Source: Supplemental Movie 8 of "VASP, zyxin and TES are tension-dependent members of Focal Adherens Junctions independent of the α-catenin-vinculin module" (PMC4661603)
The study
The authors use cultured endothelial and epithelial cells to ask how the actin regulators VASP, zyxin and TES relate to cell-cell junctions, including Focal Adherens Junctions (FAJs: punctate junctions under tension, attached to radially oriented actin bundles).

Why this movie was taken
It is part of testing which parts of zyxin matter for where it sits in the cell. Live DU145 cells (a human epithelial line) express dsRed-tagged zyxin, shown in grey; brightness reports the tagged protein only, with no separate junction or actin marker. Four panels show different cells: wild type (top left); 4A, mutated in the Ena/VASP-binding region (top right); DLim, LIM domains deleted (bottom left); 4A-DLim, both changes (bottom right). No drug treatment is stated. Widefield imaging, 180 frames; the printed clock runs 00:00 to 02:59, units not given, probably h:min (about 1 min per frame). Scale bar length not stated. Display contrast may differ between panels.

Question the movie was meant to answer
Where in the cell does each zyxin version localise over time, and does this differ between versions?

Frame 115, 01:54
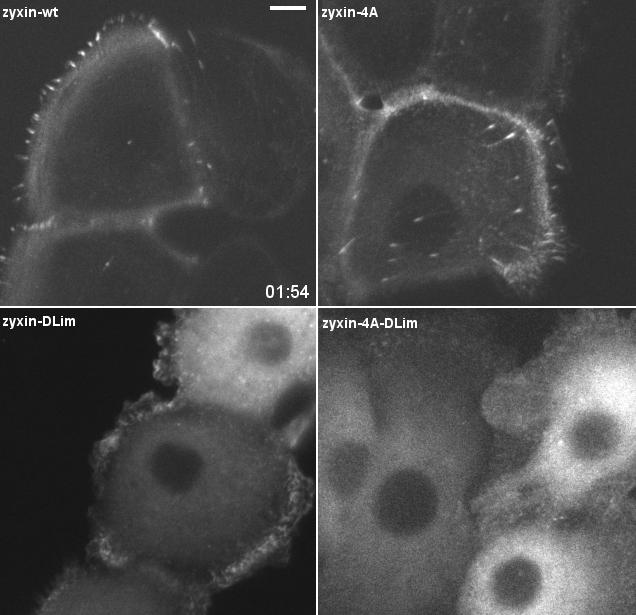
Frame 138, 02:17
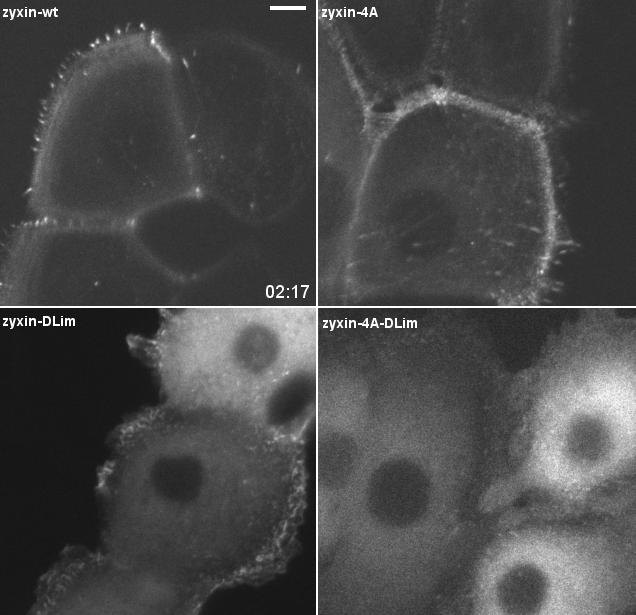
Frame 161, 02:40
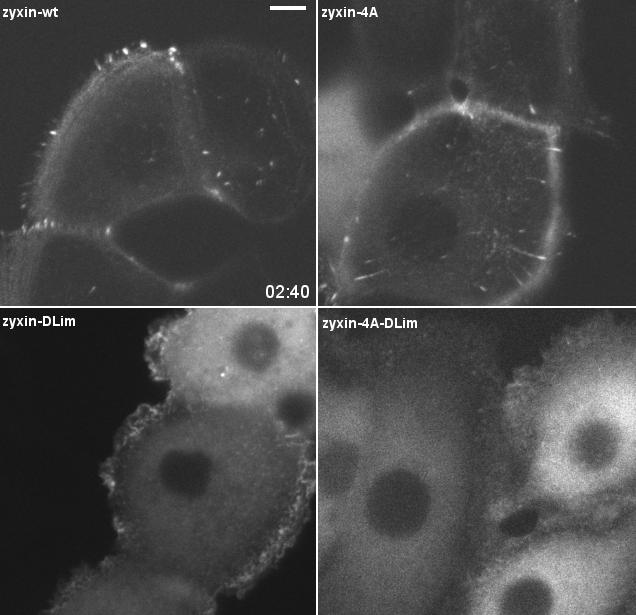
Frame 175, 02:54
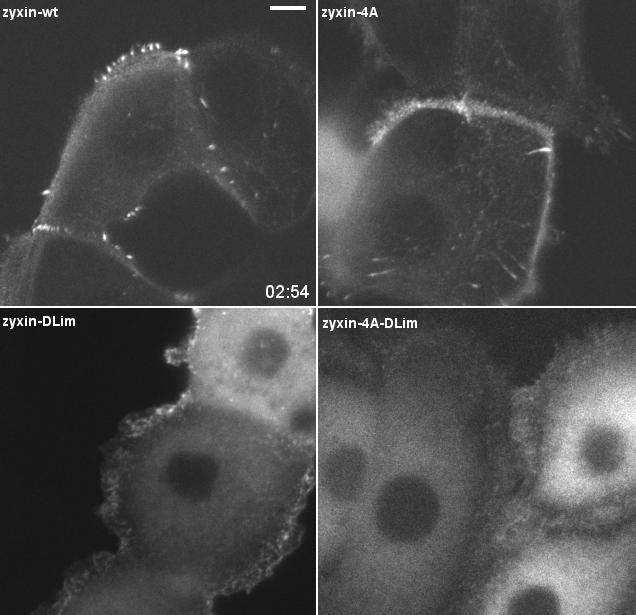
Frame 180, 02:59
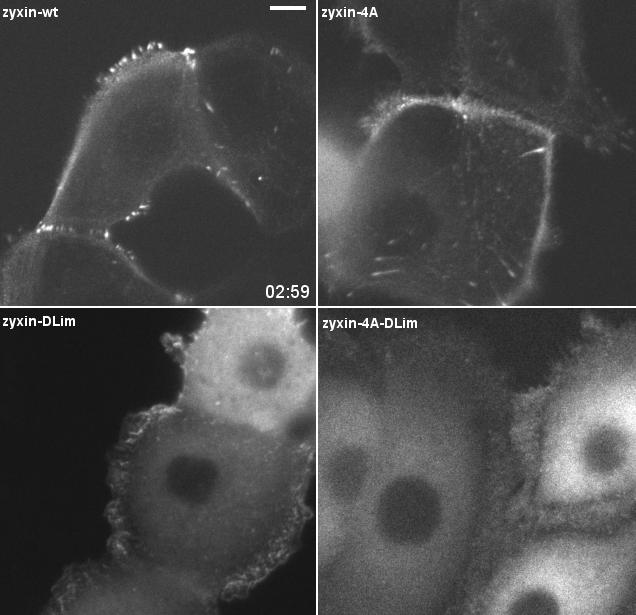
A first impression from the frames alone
Zyxin-4A forms short spikes across a real cell-cell border late in the movie, resembling tension-bearing junctions it is reported not to reach. Frames: for most of the movie zyxin-4A makes a smooth band that also runs around the free edge, so it need not be junctional. Late on, the vertex carries a star of short spikes around a small hole, and by about 02:53 the left part of the border becomes a fringe of short elements crossing the band. Established: FAJs are punctate or streaked attachments at the ends of radial bundles. Inference: Ena/VASP binding may not be strictly required at strongly loaded junctions, or it may raise the load threshold. This conflicts with a simple reading of the legend that no mutant reaches junctions. The spikes could instead be substrate adhesions, retraction fibres or membrane folds beside the bright left neighbour.

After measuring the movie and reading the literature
Mutant zyxin fringe marks a resealing cell edge
In one cell, the late fringe of mutant-zyxin spikes appears only after a stretch of border had pulled back from a gap and begun to spread out again, so it looks like an ordinary advancing cell edge rather than a tension-bearing junction, while a bright corner where cells meet stays unexplained because no junction marker was filmed.

What cannot be tested comes first: this movie has no cadherin, actin or tension marker, so whether any 4A spike is a junction is undecided by direct evidence. The counts are one border-opening event and one vertex, in one cell.

The spikes the first reader saw are real, but are two different things. At the left end of the border a dark hole beside the band enlarges from about frame 150, and the main cell's edge pulls back until frame 161-163, then advances. All 29 adjacent measurement lines show this reversal and none of 29 on the right part of the same border do; these lines sample one event, not 29. The fringe is absent at maximum recoil and appears as the edge advances. Signal outside the band then rises on 28 of 29 lines, while signal inside stays flat. The same cell carries similar radial fringes earlier at a free edge. The best reading is a lamellipodium re-spreading over a gap; the movement is seen, the name and cause are inferred.

Several results cut the other way. Outer texture was already high at frame 150, before the gap fully opened. A simpler width measure showed outward broadening clearly on one of three lines. The hole is only probably cell-free, and by frame 180 the fringe may touch a dim neighbour. The one gap in the wild-type panel formed chunky puncta on its edge, not a fringe. That last result also shows that zyxin puncta on a former border need not be tension-bearing junctions.

The vertex is separate. It is not a late event: the node exceeds the adjoining band about 1.6-2.1 fold from frame 89 onward, with variable values, sometimes below one, earlier. The paper says 4A keeps its actin localisation, and zyxin's LIM domains find strained stress-fibre sites on their own, so actin binding at a crowded vertex is plausible. It is untested, and a true junctional pool there is not excluded.

Along the rest of the border 4A is a grainy band; my puncta score agreed but missed visible wild-type puncta, so it adds little.

The paper claims loss of concentration at FAJs, shown in fixed HUVEC with alpha-catenin; the movie legend words this more broadly. Nothing here overturns the paper's claim. Gap closure by junctional lamellipodia is known in endothelium. What is left is one bright vertex in one cell, worth a two-colour check and no more.

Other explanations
1. Ena/VASP-independent FAJ recruitment: about 5% for the fringe (arises after recoil, on a side facing a gap, outward-biased); about 15% at the vertex, where contact persists and no marker excludes it.
2. Basal focal adhesions: the likely identity of the many isolated streaks in the interior and at the free edge, by shape and position only; as a component of the fringe or inward vertex streak about 40%. In the WT panel, puncta appear along an edge facing an open gap (1 of 1 gap, f164-180), so zyxin puncta at a former border need not be FAJs.
3. Retraction fibres: about 10%; the edge is smooth at maximal retraction and the fringe comes with advance.
4. Haze, focus or display artefact: under 5% for the fringe (sharp, moves coherently); haze does affect the gap darkness reading.
5. Early new junction with a dim neighbour: about 15% by f175-180, compatible with the main explanation.
6. Recruitment through endogenous zyxin: untestable here.

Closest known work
Nearest opened: PMC7815704 (passages): junction-associated intermittent lamellipodia form where endothelial adhesion is weak or lost and close gaps. Same sequence of gap then protrusion; differs in HUVEC and in having no zyxin in the returned passages. For the fringe nothing mechanistically new is left.
PMC4661603 (source, opened): 4A on actin and focal adhesions, not FAJs; vertex not mentioned.
PMC3749209 (opened, passages): zyxin LIM domains necessary and sufficient at strained stress-fibre sites; not vertices, not 4A.
PMC13575793 (opened, passages): zyxin/LPP at apical junctions in Xenopus; cites Drosophila zyxin strong at tricellular vertices; no Ena/VASP-binding mutant in the returned passages. What is left as new: one vertex in one cell bright with the 4A mutant.
PMC6119192 and PMC12863670: search abstracts only. Hansen & Beckerle 2006 was searched for but not found, so prior reporting of 4A at cell contacts is unchecked.

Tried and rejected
Puncta and roughness scoring as a FAJ test: missed visible WT puncta in several frames, so weak. First vertex/band ratio used a loose band estimate; replaced by ridge walking. One of two first control lines failed through tracker jumping; replaced by 29 control lines. Half-width broadening clear on 1 of 3 lines; the 29-line test was more consistent, but its lines are not independent. Automated gap area merged with dim cytoplasm and is not used. WT gap edge as a second example of the fringe: not matched, it forms chunky puncta instead. Physical speeds not given: scale bar and clock units unstated.

